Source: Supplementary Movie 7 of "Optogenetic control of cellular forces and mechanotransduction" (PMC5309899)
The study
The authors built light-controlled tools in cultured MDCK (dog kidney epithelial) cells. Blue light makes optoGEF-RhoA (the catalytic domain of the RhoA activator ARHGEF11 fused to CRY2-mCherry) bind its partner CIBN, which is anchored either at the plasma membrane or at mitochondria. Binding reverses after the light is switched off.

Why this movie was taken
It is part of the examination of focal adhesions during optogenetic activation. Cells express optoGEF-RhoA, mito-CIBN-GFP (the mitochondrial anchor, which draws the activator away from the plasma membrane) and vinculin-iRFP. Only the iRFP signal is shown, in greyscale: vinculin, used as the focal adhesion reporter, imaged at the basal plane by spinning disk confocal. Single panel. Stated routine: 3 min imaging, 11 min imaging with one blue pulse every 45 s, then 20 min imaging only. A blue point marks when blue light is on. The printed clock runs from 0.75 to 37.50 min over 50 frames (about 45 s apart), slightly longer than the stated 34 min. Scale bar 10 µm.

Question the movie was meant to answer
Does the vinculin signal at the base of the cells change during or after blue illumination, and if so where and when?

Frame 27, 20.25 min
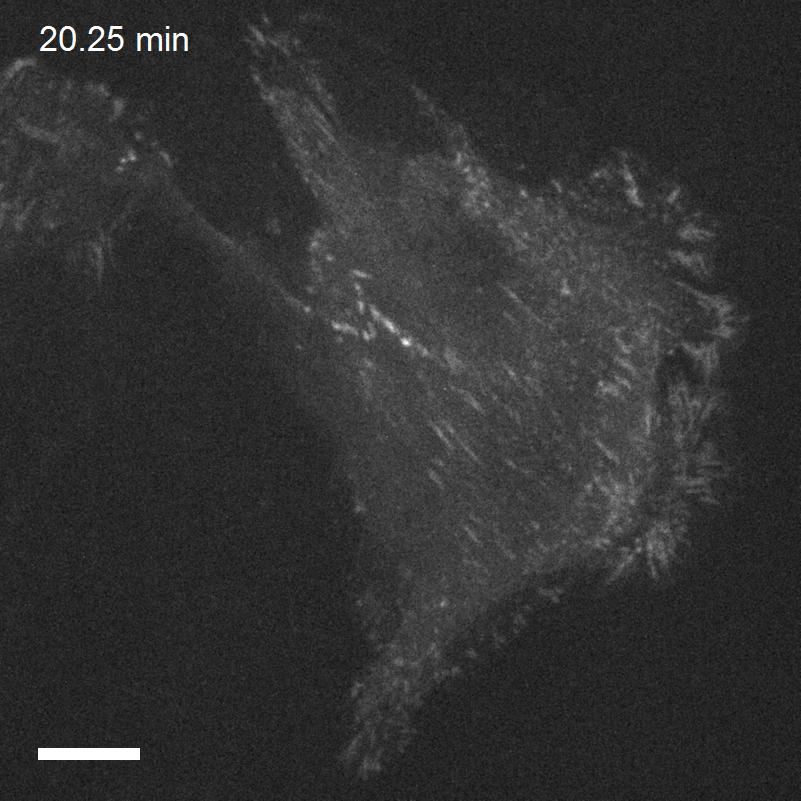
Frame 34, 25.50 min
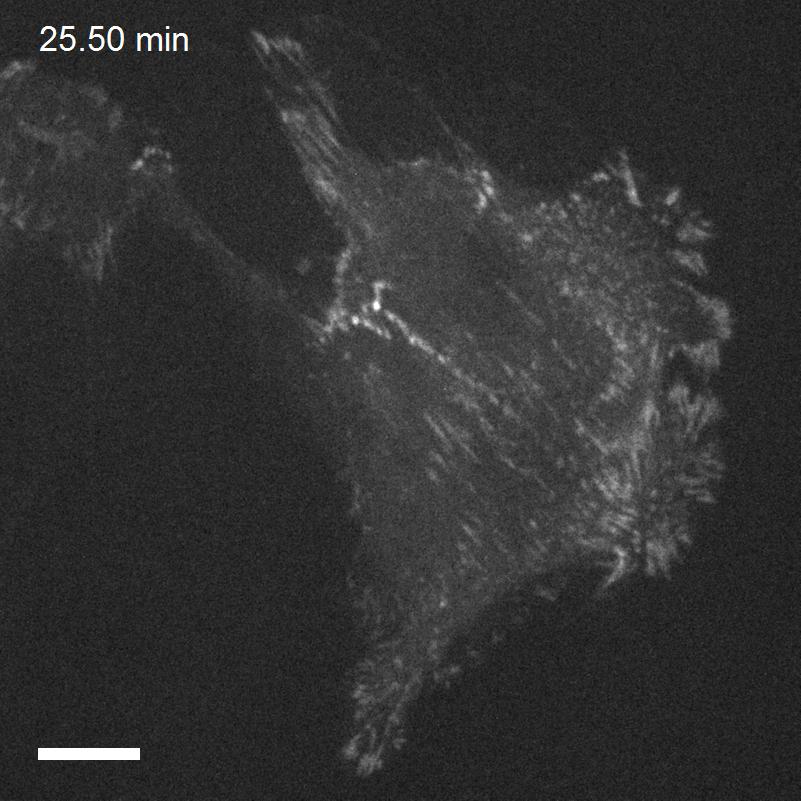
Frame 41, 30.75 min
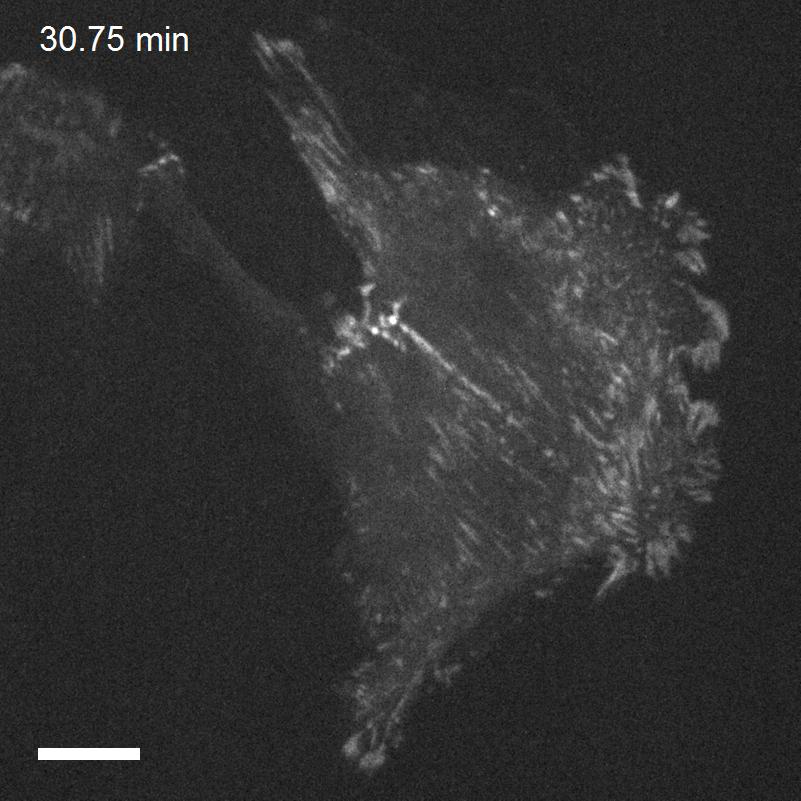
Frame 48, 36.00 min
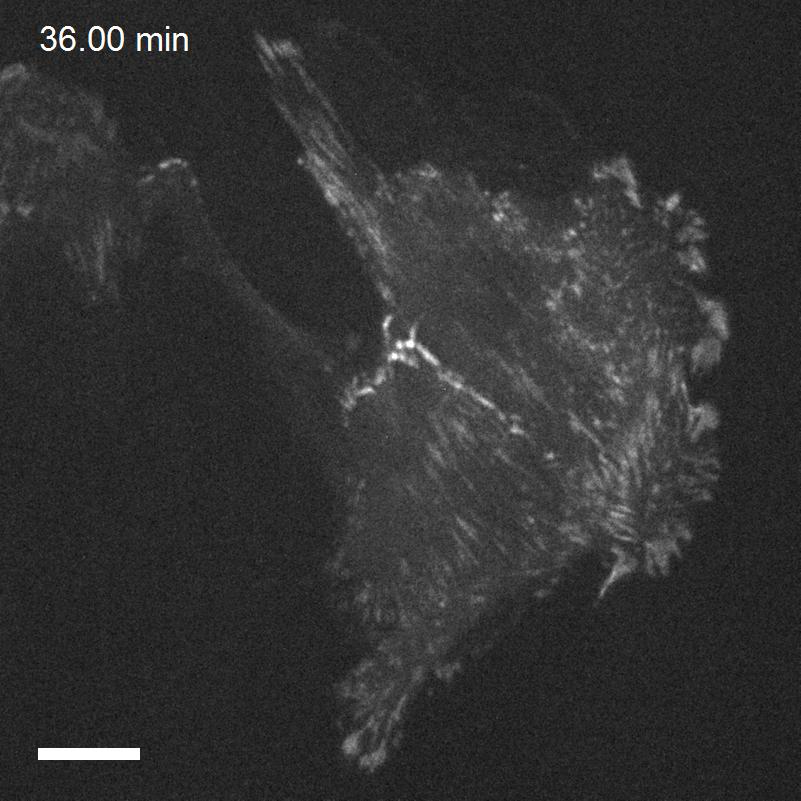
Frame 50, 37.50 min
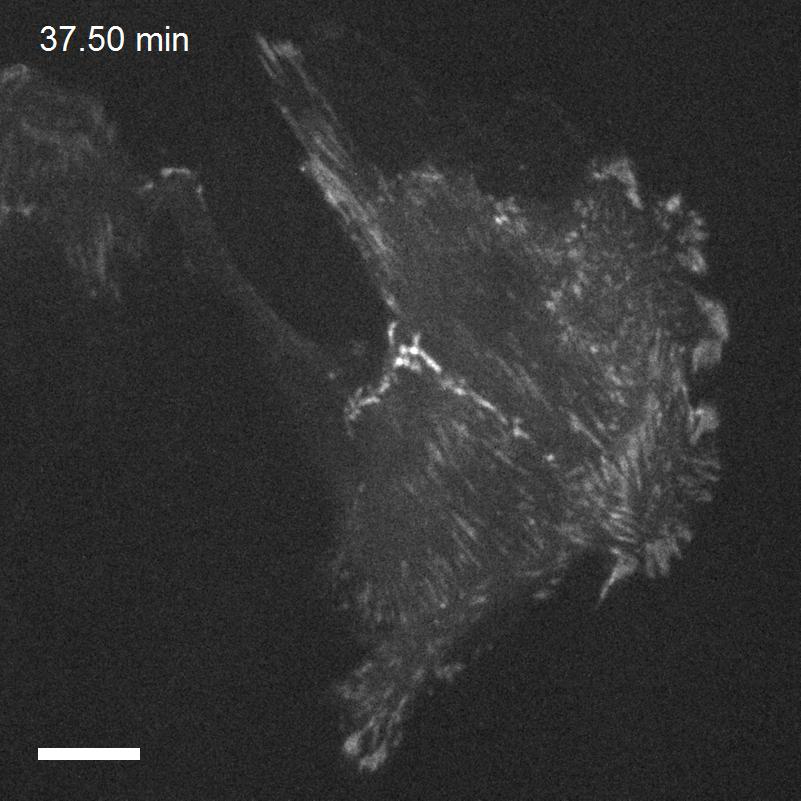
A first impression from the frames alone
A field of vinculin dots, not streaks, fills the regained lamella and organises into an arc about 10 µm across, with a possible small ring nearby. Seen: from about 19.5 min many small dots appear here, where the pre-light cell had short, mostly oriented streaks. From about 30 min brighter dots line up as a curved arc that persists to the end, and around 32-33 min one spot looks like a ring about 2 µm wide. Beneath the body and along the lower outer margin, by contrast, vinculin recovers as aligned streaks. The notes do not describe this. Known: podosomes carry vinculin rings, and low RhoA activity favours podosome-like sites in some cells; dots can also be nascent adhesions lacking aligned stress fibres. Inference: the recovery may pass through a different adhesion type locally, or the arc may mark a lamella-body boundary, a transverse actin arc or a fold of overlapping membrane. The apparent ring is near the resolution limit.

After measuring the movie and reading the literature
Small adhesions regrow; one adhesion arc shifts inward
In the one movie with an adhesion marker, part of the cell regrows small, poorly aligned adhesion spots much like those it had before the blue light, and a curved band of brighter spots then forms and most of it shifts towards the cell centre; nothing seen points to a special adhesion type, but what the band is was not tested.

The tests that would name these structures cannot be run: this movie has one vinculin channel, and no other movie carries vinculin. Everything below rests on one field in one of one vinculin movie.

Sequestering the RhoA activator dissolves most adhesions, and they return after the light. The first reader saw a new field of dots, an arc and perhaps a ring, and raised podosomes.

The dots are real. Their pattern correlates 0.46 after 6 min against a shifted null near zero, and 43% remain in place against 9% by chance. But they are not mainly on regained ground: 83-89% lie inside the pre-light outline. Nor are they clearly a new type: aspect ratio (1.74-1.93 before, 1.68-1.99 after), spacing near 1 µm and region-wide alignment all overlap with pre-light values, and density returns. Some measurements favour the first reader. Objects are slightly shorter, local alignment falls from 0.38 to 0.28-0.34, and the lower margin's region-wide alignment rises from 0.23 to 0.40 while this field stays at 0.14-0.20. The contrast with the body was there before light; this contrast with the lower margin grew during recovery.

The arc becomes a distinct band around frames 33-36. Its mean radius grows from 4.2 to 5.7 µm, into the cell body, at about 0.15 µm/min. The shift is seen in 4 of 6 sectors. Of 10 bright objects tracked on or near it, 2 moved inward and 8 stayed, so the arc advances partly by sliding and partly by new spots appearing. That fits adhesions gathering at a lamella-to-body boundary, perhaps a transverse arc, but nearly as well a beaded cell-cell contact or overlapping edge, since a junction-like beaded line sits lower left and a bright line crossed nearby before light. I do not choose firmly.

The ring is one oval that narrows into two dots by frames 47-50, a poor match to podosomes. The actin relaxation movie, a different cell, recovers mainly as fibres without an array of cores.

The paper reports reversible loss of adhesions and plots total signal; Fig. 3e shows this field, and no dots, arc or ring are described in what I read. The nearest paper, PMC2535565, already links low contractility to small dot-like adhesions and small adhesions to lamellar boundaries. What remains new is local layout in one field.

Verdict: observation partly right; podosome-like reading not supported; low interest. Vinculin with F-actin and E-cadherin would identify the arc.

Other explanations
1) Arc is a cell-cell contact or overlapping cell edge (about 0.35). For: a beaded junction-like line lower left; a bright line with a knot crossed nearby before light; partly fixed, partly moving spots would also fit; PMC3215179 reports punctate vinculin at MDCK junctions along wound edges. Against: the old line was not followed continuously into the arc; cell number unknown. 2) Fold or other structure (most of the remainder, about 0.2). 3) Podosomes or rosette (about 0.04). For: one ring-shaped object; slightly rounder texture locally. Against: 1 ring, not a field, resolving into two dots; shape and spacing as before light; appears in recovery, when RhoA signalling is expected to return; no core array in Movie 6, a different cell. Not excluded without actin. 4) Noise, focus or display artefact for dots and arc (about 0.03). Against: stable background 38.0-39.0, noise sd about 5.3 and persistence above null. 5) Ring as closing vesicle, ruffle or membrane loop: untested.

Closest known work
Nearest: PMC2535565 (opened passages): inhibiting contractility multiplies small dot-like adhesions, and small adhesions can mark the lamellipodium/lamellum boundary without maturing. Same: dot-like adhesions, adhesions at a moving boundary. Differs: drugs, other cells, boundary advancing outward. Left as new: only the place and shape of regrowth after optogenetic release in one MDCK field, and the inward shift of the arc. PMC5309899 (opened): same movie, total signal only. PMC8009661 (opened passages): vinculin nascent-adhesion lifetimes in epithelial cells. PMC3726642 (opened passages): ROCK inhibition leaves puncta near the edge in U2OS cells; transverse arcs at lower dose. PMC3215179 (opened passages): vinculin at MDCK junctions. PMC3921150 (abstract only): podosome vinculin rings in macrophages. PMC5765046 (abstract only): podosome rosettes in Src-transformed fibroblasts.

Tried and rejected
My first account, a band sliding over stationary dots, was tested in the swept annulus and narrowed: only 4 of 6 sectors shift and 8 of 10 tracked objects are static. The stationary interior dots (correlation 0.36 at 15 min) lie mostly outside the swept zone, so they do not show the arc passing over anchored sites. My claim that all regional contrast pre-dated light was also narrowed: that holds for the body, not for region-wide alignment of the lower margin. Nearest-neighbour tracks of all dots were dropped because a 5 px gate with 10 px spacing lets chance links extend them. Fixed-threshold shape was repeated with rank thresholds. Ring-fit scores were not specific. Drift f29-f49 (y, x): field 2.5, -0.9 px; lower margin -1.4, -3.4; body 4.6, 1.6, not a common shift and smaller than the arc's 16 px. Nuclear shadows did not settle the cell number.

